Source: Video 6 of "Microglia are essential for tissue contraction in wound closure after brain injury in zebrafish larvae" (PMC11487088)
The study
The authors stab the optic tectum (upper midbrain) of anaesthetised zebrafish larvae at 4 days post-fertilisation with a fine insect pin, film the living brain as the wound heals, and ask what microglia, the brain's resident immune cells, do in it.

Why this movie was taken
It is one of a set of fast, high-magnification confocal time-lapses of microglia and their surroundings in the injured tectum; the text says this imaging started about 6 h after injury. The larva is Tg(her4.3:GFP-F); Tg(mpeg1:mCherry), with no drug or mutation stated. Green is membrane-tethered GFP in the fine processes of radial glia, which the authors call astrocytic processes. Red is mCherry in microglia (mpeg1 marks macrophages and microglia). Single panel, two colours merged. The printed clock runs from 00:00 to 00:54, read here as min:s; the caption gives 6 s between frames, although the file has 9 frames. No scale bar is stated, nor whether this is one plane or a projection.

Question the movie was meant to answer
How do microglia and the neighbouring astrocytic processes behave relative to each other over about a minute?

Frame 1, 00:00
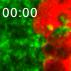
Radial glia in the zebrafish tectum serve as stem cells and also do much of the work of astrocytes, filling the neuropil with fine membranous processes, here outlined by membrane-tethered GFP. Microglia, filled with mCherry, live among those processes. They probe, migrate and engulf debris with an actin-driven cortex, digesting what they take up in acidifying phagosomes. About six hours or more after the stab, the movie asks how the two partners behave over seconds: whether the microglia push, pull, enwrap or swallow the glial processes, or simply lie against them.

At this moment the glial meshwork directly abuts a bulky, broad-lobed microglial mass, with no cell-free gap resolved between them. That blunt outline is amoeboid, which fits a reaction to the wound but does not prove one: in juvenile zebrafish, tectal microglia are amoeboid even without a stab (PMC8501082). Only part of the mass is in view, and it could be more than one cell. Dim, rounded areas within it are probably vacuoles or phagosomes, or places where the cytoplasm is thin. In the notch below the upper lobe, a GFP-rich bead of glial membrane sits right at the microglial margin, a likely contact point. A compact GFP-positive spot lies inside the outline, and a GFP-positive strand runs into a cleft between lobes. The spot could be ingested membrane, or a process crossing above or below the cell; one frame cannot decide. The strand looks more like a process still outside, gripped or bypassed by the lobes.

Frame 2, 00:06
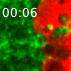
Over six seconds the microglial mass holds its ground: its border with the glial meshwork barely shifts, so it is neither advancing nor visibly dragging the processes here. A reactive microglia creeping at micrometres per minute would hardly move in this time, so the stillness does not rule out migration.

The finer changes are inside the outline. The GFP-positive spot stays in place but now resolves into a GFP-dominated part beside one where GFP and mCherry overlap. It could be glial membrane in a vesicle pressed against microglial cytoplasm, or two small objects in contact. If it is internal, its GFP suggests the compartment is not yet strongly acidic, since acid dims GFP. Nearby, the GFP in a dark pocket looks rounder and less clearly joined to the strand in the cleft, with mCherry stronger between them. That might be a lobe closing around a process, but a slight focus shift would look the same. The strand itself remains in the cleft.

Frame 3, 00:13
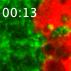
The microglia still holds its position against the glial meshwork, and the clearest change is within its outline. The dark pocket holding GFP has narrowed, with mCherry-filled cytoplasm now occupying part of its former margin while a small GFP core remains. That continues the rounding seen one frame earlier, so a lobe or phagocytic cup tightening around glial membrane has become a little more plausible. Actin-driven cups can move this fast, but slight drift in focus could still shrink the pocket.

The compact spot stays put, but its two halves are less distinct as mCherry now overlaps more of the GFP-dominated side. This could be cytoplasm shifting over a vesicle, or the object turning; one step is too little to infer acidification or digestion. In the cleft, the glial strand looks more beaded but is not being visibly drawn inward, and the meshwork outside shows no coordinated pull toward the microglia.

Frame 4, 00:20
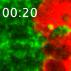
The microglia now appears to make contact with a single glial process. The lower corner of its upper lobe, which had drawn in slightly seven seconds ago, reaches out again onto the GFP-rich bead in the notch between lobes, and mCherry there roughly doubles. A local actin-driven protrusion could do this in seconds, and such a contact would be the place to grip a process. The bead itself sits very slightly nearer the cell, a shift too small to call a pull. The rest of the lobe's margin has not advanced.

Inside, the small pocket has lost its distinct GFP core and now holds dim, mixed signal. That fits cytoplasm closing over it, GFP quenching by acid, or the contents leaving the focal plane, so the case for a closing cup is no stronger. The compact spot stays put with GFP and mCherry still overlapping, as would a vesicle held within or against the cell. The strand in the cleft looks more continuous than beaded, so the earlier beading was probably not fragmentation, and it is still not visibly drawn inward.

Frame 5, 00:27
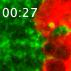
The microglia's upper lobe begins to draw back, and the glial bead it had just overlapped starts to lengthen into a short strand. The lobe's margin recedes by a small but measurable step, largest along its lower part, while the lower lobes and the bright glial node behind the bead stay put. The strand runs from that node to the edge of the lobe, with some mCherry overlap at its tip. Traction through a contact point would do this, though one step cannot separate pulling from a process growing or tilting into view.

The compact spot moves deeper into the upper lobe in this interval, in company with the margin, so it is probably riding with the cytoplasm rather than being carried alone. The small pocket that had lost its GFP core is now almost filled by mCherry. Cytoplasm may have closed over it, or it may have left the focal plane; with no GFP left to follow, it cannot be counted as a completed engulfment.

In the cleft, glial GFP has gathered into a rounder patch, still joined to a thin strand on its far side. The lobes may be squeezing it, but nothing shows it has been severed.

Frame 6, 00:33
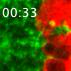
The microglia's upper lobe keeps drawing back, and a glial process follows it. The strand that began at the bead in the notch is longer and its tip has advanced toward the cell, staying at the lobe's edge where GFP and mCherry meet, while the node at its base does not move. One end held by the meshwork and the other moving with the microglial margin is what traction on a tethered process would look like; growth of the process into vacated space remains possible. The lower lobes stay put, so this is not tissue drift. GFP and mCherry also overlap just inside the lobe's blunt tip, which could be glial membrane lying over a thin margin as easily as uptake.

The compact spot has moved farther into the lobe, by about as much as the margin recedes. It is probably riding with the retracting cytoplasm, either inside the cell or stuck to it.

In the cleft, the rounded GFP patch has opened into two uneven parts, with the far strand brighter and still attached. Its earlier rounding was therefore probably not steady squeezing toward severing.

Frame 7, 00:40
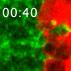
The microglia's upper lobe makes its largest step back so far, and the glial process tethered to it is drawn out into a clear, nearly straight strand. It runs without a break from the stationary bright node in the meshwork to the lobe's lower corner, where its tip meets mCherry. A straight, lengthening strand between a fixed base and a moving cell edge points to tension, probably generated as the lobe's cortex contracts and pulls through an adhesive contact. The neighbouring glial landmarks barely move, so any load is carried by this one process rather than by the whole meshwork. The lower lobes again stay put.

mCherry is much dimmer near the lobe's blunt tip, as expected if that margin is thinning or lifting out of the plane. The GFP overlapping there persists as the mCherry fades, which favours glial membrane lying over a thin edge rather than uptake.

The compact spot has moved deeper again, by about as much as the margin, so passive carriage still explains it better than active transport. In the cleft, glial GFP is more diffuse but the bright far strand persists, so nothing shows cutting or swallowing.

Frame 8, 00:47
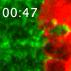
The glial strand reaches its greatest length, as the microglia's upper lobe recedes for another step and its lower corner draws back most. The strand's tip is now a bright knob that has travelled with that corner and still touches it, while its base holds in the meshwork; from its starting bead it has lengthened by roughly three quarters. A sustained match over several steps makes traction through a firm contact more likely than edge flicker or chance growth, and glial membrane may be bunching where it is gripped. The lobes below shift no more than the slight drift shared with the meshwork, so the retraction has not spread to them.

GFP and mCherry still overlap near the thinned blunt tip of the lobe, again consistent with glial membrane over a thin margin.

The compact spot shifts slightly deeper and looks elongated, as if pressed or turned while riding with the cytoplasm. In the cleft, glial GFP now forms a rounder profile with a bright curved rim still joined to the far strand. The lobes may be moulding around a process, but similar rounding at 00:27 reversed, so this is not evidence of engulfment.

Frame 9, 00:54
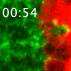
The microglia's retraction largely stalls, and the glial strand stops lengthening with it. Its tip stays beside the lobe's lower corner and its base stays in the meshwork, with no recoil, so the contact probably still holds. The strand is a little dimmer than seven seconds ago, which could be slight loss of tension, thinning or a change of focus. Strand and margin pausing together again supports a mechanical link over independent growth.

In the cleft, the GFP profile is an oval with its brightest rim on the far side and some mCherry at its centre, and its far end overlaps mCherry more. Microglial cytoplasm may be folding around a glial process, or glial membrane may be lining a vacuole; without depth information, neither sealing nor severing can be claimed. The compact spot barely moves and overlaps mCherry more fully, as an attached or internal vesicle would.

Over 54 seconds, then, one lobe of the microglia touches a glial process, withdraws, and draws that process out into a strand, while most of the surrounding meshwork holds nearly still. This is what local traction should look like, though no force is reported here and no completed uptake is visible.

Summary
In the injured tectum, radial glia fill the neuropil with fine processes, and microglia live among them, reshaping through their actin cortex and taking up debris. Here a broad-lobed microglial mass, possibly more than one cell, stays against the GFP-labelled glial meshwork throughout. Until 00:20 its border shows little net movement; at 00:20 the lower corner of the upper lobe reaches onto a GFP-rich glial bead. From 00:27 to 00:47 that lobe draws back step by step and its margin dims, probably through cortical contraction or cytoplasm flowing inward. Over the same steps the bead is drawn out into a strand, its tip travelling with the lobe and its base fixed in the meshwork, until it is roughly three quarters longer than at the start. Lobe and strand then pause together at 00:54. The lower lobes and the other glial landmarks move little beyond a slight shared drift. Within the microglial outline, a compact GFP-positive spot moves deeper with the retracting lobe, a small pocket loses its GFP between 00:00 and 00:20, and the glial GFP in the cleft changes shape repeatedly.

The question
The movie largely answers this: a microglia can contact a neighbouring process and, within half a minute, draw it toward itself. Comparing 00:20, 00:40 and 00:47, the strand lengthens in step with the receding lobe while its base holds, which is best read as local traction on one tethered process rather than a pull on the whole meshwork. A companion movie described by the authors as traction shows the same sequence: the cell reaches out, retracts, and leaves a glial strand stretched to its edge. The movie does not report force, and a process growing or tilting into the vacated plane could look similar. GFP within or between the lobes is compatible with wrapping or uptake, but no process is seen severed and enclosed. Without depth information, a scale or an uninjured comparison, overlap cannot prove internalisation, nor can the behaviour be attributed to injury.

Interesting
First, the glial strand follows the retracting lobe (00:20–00:47) and stops when it stops. Confidence in the coupled movement is fairly high, in tension moderate. Cutting the strand with a laser should make lobe and process recoil apart; an actin reporter in the microglia should brighten at the contact, and myosin II inhibition should prevent the stretch.

Second, the small pocket loses its GFP between 00:00 and 00:20 as mCherry fills it. Acid quenching, closure or focus drift could each explain this; confidence in digestion is low. A pH-stable glial membrane tag, with LysoTracker or bafilomycin, would test it. The rounded GFP in the cleft at 00:54 is equally open, and fast z-stacks with a microglial membrane marker would separate an open cup from a sealed phagosome.

Third, the compact spot travels deeper as the upper lobe retracts, by about the same distance. Confidence in the movement is high, in its being inside the cell lower. Passive carriage predicts that it follows cytoplasmic flow; tracking it in three dimensions, with microtubule inhibition, would distinguish carriage from active transport.

